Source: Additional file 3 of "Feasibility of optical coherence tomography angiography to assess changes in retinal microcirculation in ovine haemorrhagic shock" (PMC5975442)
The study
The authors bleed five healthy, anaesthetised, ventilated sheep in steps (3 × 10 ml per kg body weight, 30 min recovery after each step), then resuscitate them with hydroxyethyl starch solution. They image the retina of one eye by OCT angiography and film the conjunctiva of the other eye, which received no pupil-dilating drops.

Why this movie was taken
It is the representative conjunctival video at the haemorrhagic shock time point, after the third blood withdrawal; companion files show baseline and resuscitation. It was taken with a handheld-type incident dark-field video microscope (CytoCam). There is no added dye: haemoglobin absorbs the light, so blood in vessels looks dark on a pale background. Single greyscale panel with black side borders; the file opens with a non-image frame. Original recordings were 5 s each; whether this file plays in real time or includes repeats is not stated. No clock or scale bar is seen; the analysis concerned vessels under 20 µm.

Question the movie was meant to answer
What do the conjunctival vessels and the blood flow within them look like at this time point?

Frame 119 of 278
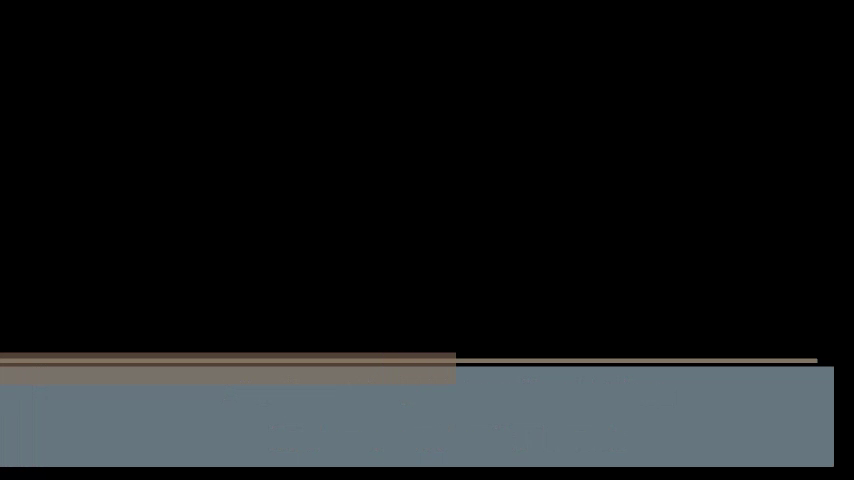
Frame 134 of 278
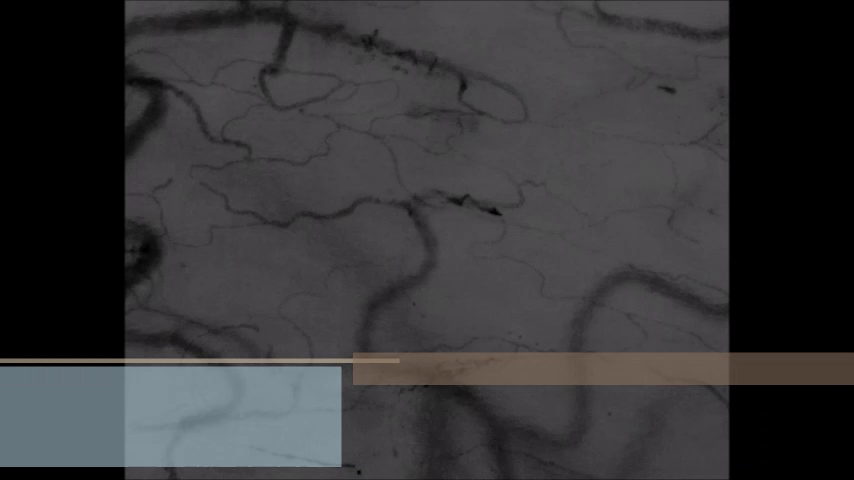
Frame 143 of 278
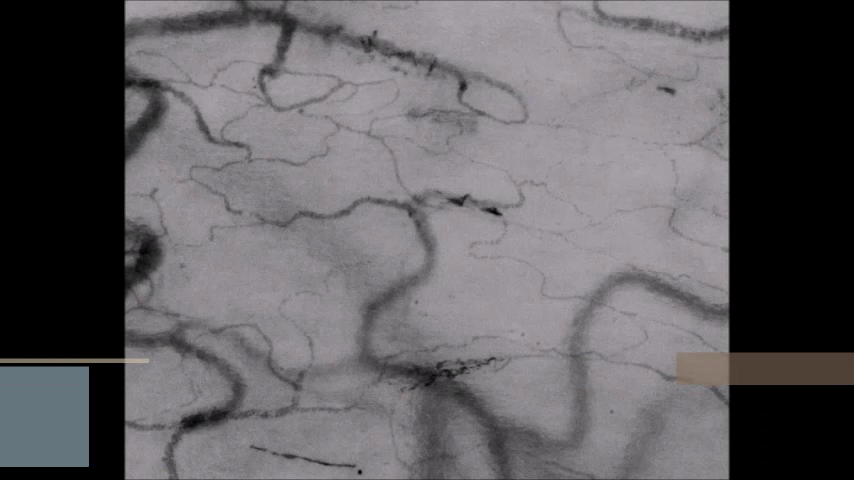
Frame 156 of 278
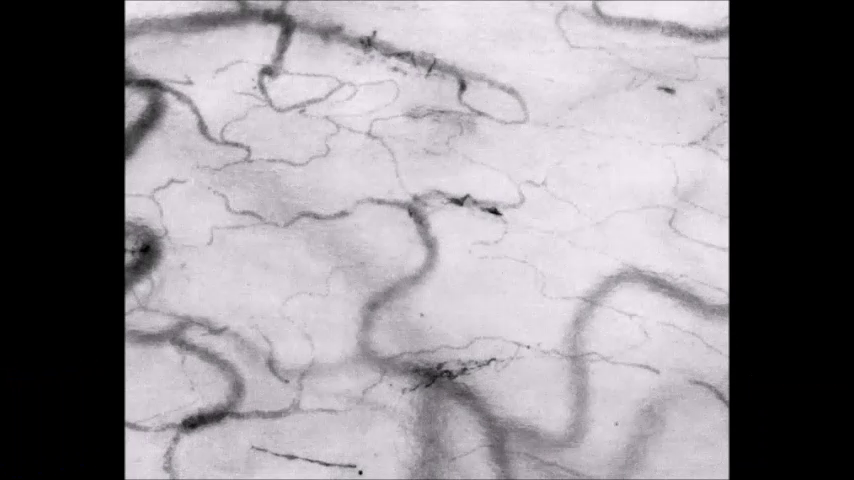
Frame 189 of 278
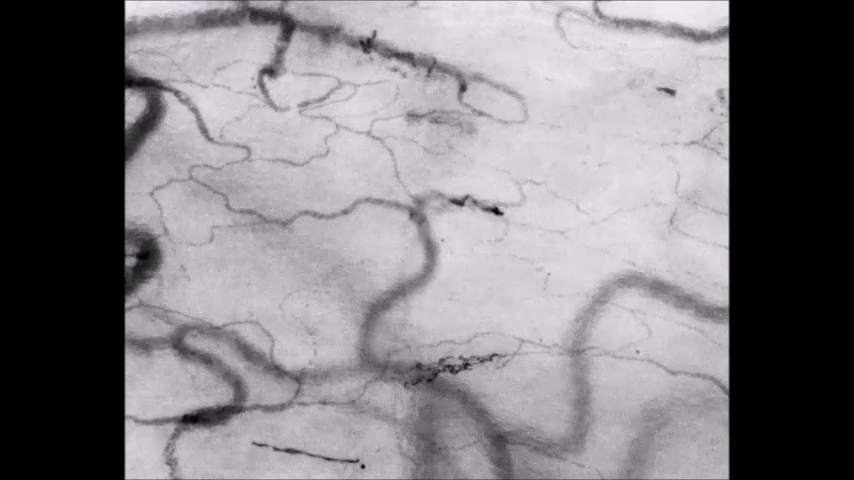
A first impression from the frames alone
A small dark dot not bound to any vessel jitters, then travels across the tissue while the vessels stay almost still. Seen: the dot lies below the fine vessel and wavers slightly until about frame 174. By 178-181 it has moved up to the fine vessel, roughly a tenth of the image width, and it then drifts onward to frame 201. The second showing repeats the path (e.g. frames 248, 255, 263, 278). The vessels move far less, and the black dot at the end of the beaded line stays with the tissue. Inference: the dot is either a particle in the tear film or dirt on the probe or sensor in a clip that was stabilised on the vessels. If it is dirt, its path records the tissue or probe movement that stabilisation removed. Its main jump falls when the pigment shifts against the vessels and the oblique limb darkens, so those changes are more likely mechanical or optical. The notes do not describe this dot.

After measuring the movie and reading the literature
Moving dot is dirt in the camera
The dark dot that wanders across the sheep's eye surface belongs to a fixed group of specks that recurs in all three films (five specks in two films, four in the third), so it is part of the instrument and only seems to move because the films appear to have been steadied on the blood vessels.

The question was whether the dark dot near the right edge belongs to the eye (a cell, pigment or tear-film debris) or to the camera. The decisive raw, unstabilised recording is not available, so the answer rests on comparing movies.

The dot moves as described. It wavers until about frame 174, climbs 62 pixels by frame 181, and ends about 79 pixels up and 34 right by frame 201. Whole-image registration of the tissue stays within one pixel. Such stillness suggests the clip was steadied on its vessels; that is inference, since the passages read do not say so.

A loose particle would move alone; dirt in the instrument would travel with every other fixed speck. Averaging frames while following the dot brought out four more specks. Their spacing holds to about two pixels over 44 unique frames while the group travels 96 pixels vertically.

The arrangement was then searched for in the paper's two other movies, which show different vessels. It beats its mirror images in 30 of 30 resuscitation frames, at 0.94 of the size, and in 50 of 51 baseline frames, at the same size. With one speck left out, the other four predict its position in 27-30 of 30 resuscitation frames. Baseline is weaker: three specks are predicted in 31-43 of 51 frames, the main dot in 21 and the fifth speck in only 1. So five specks repeat in one other movie and four in the other. A tear-film particle or cell cannot keep one arrangement before bleeding, in shock and after fluid. Whether the dirt sits on the sensor, internal optics or a reused cap is untested.

The path is therefore, by inference, a mirror record of the motion that stabilisation removed. The first reader suspected that simultaneous changes were mechanical. Step by step, the beaded line (r 0.88), lower-right tissue (r 0.85) and central pigment (r 0.65) do shift with the dot, although the pigment's raw position does not follow it (r 0.21). The oblique limb's darkness follows only as a slow trend (r 0.60-0.67) and not step by step (r 0.12), so that part is not supported. Cause is untested.

The second showing is a repeat, not independent evidence. All the paper's figures were viewed and none shows the conjunctiva. The nearest paper opened, PMC4722634, grades stability, saliva and bubbles on this device; I found none showing fixed specks. This is an artefact that the first reader suspected correctly, useful mainly as a warning not to read such dots as cells.

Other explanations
(a) Tear-film particle: about 1%. Predicts independent drift and no shared pattern; contradicted by the rigid group in 3 of 3 movies with different vascular fields. (b) Dirt on the outer probe cap: cannot be separated from sensor dirt by these data; it is instrument dirt too and is counted within the 97%. It would need the same cap, unmoved, at all three time points (PMC4512989 mentions a sterilizable cap). (c) Extravascular red cell, leukocyte or pigment cell: under 1%; same test, and the path crosses a vessel without following it. (d) Tracking or compression artefact: under 1%; high contrast, rigid over unique frames. 
SECONDARY CLAIM (simultaneous changes are mechanical): mixed. Frame-to-frame vertical steps of the dot correlate with those of the beaded line (r=0.88), lower-right tissue (r=0.85) and central pigment (r=0.65), n=43 steps, which favours mechanical shear. The pigment did not correlate in raw position (r=0.21). Darkness of the oblique limb correlated in level (r=0.60-0.67) but not in steps (r=0.12), so the limb part is not supported beyond a shared slow trend. Cause is untested.

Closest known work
Nearest opened: PMC4722634 (passages), CytoCam versus SDF image quality. Its score grades stability and 'occluding artefacts such as saliva or bubbles'. Same device and same concern; no instrument-fixed specks in the passages read. PMC12765483 (passages): software stabilisation of handheld videos; no passage on fixed specks found. PMC4512989 (passages): CytoCam optics, sensor and cap; no passage on dust found. PMC2915944 (abstract only): mechanical stabiliser for SDF. That fixed dirt seems to move after registration is established general knowledge. What is left as new is only its identification in these three films.

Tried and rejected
A first dot tracker lost the dot at frame 178; I re-tracked it using positions read from the image sheets as guides. Single-dot tracking in the other movies swapped targets, so I used the five-point template. A first version of the template test produced no output; a lighter version ran. Extra stack peaks near the beaded line and vessels were not counted, since tissue motion can produce them. Five-speck repetition at baseline was narrowed to four. The link between limb darkness and the dot's motion was dropped after step-wise correlation gave r=0.12.

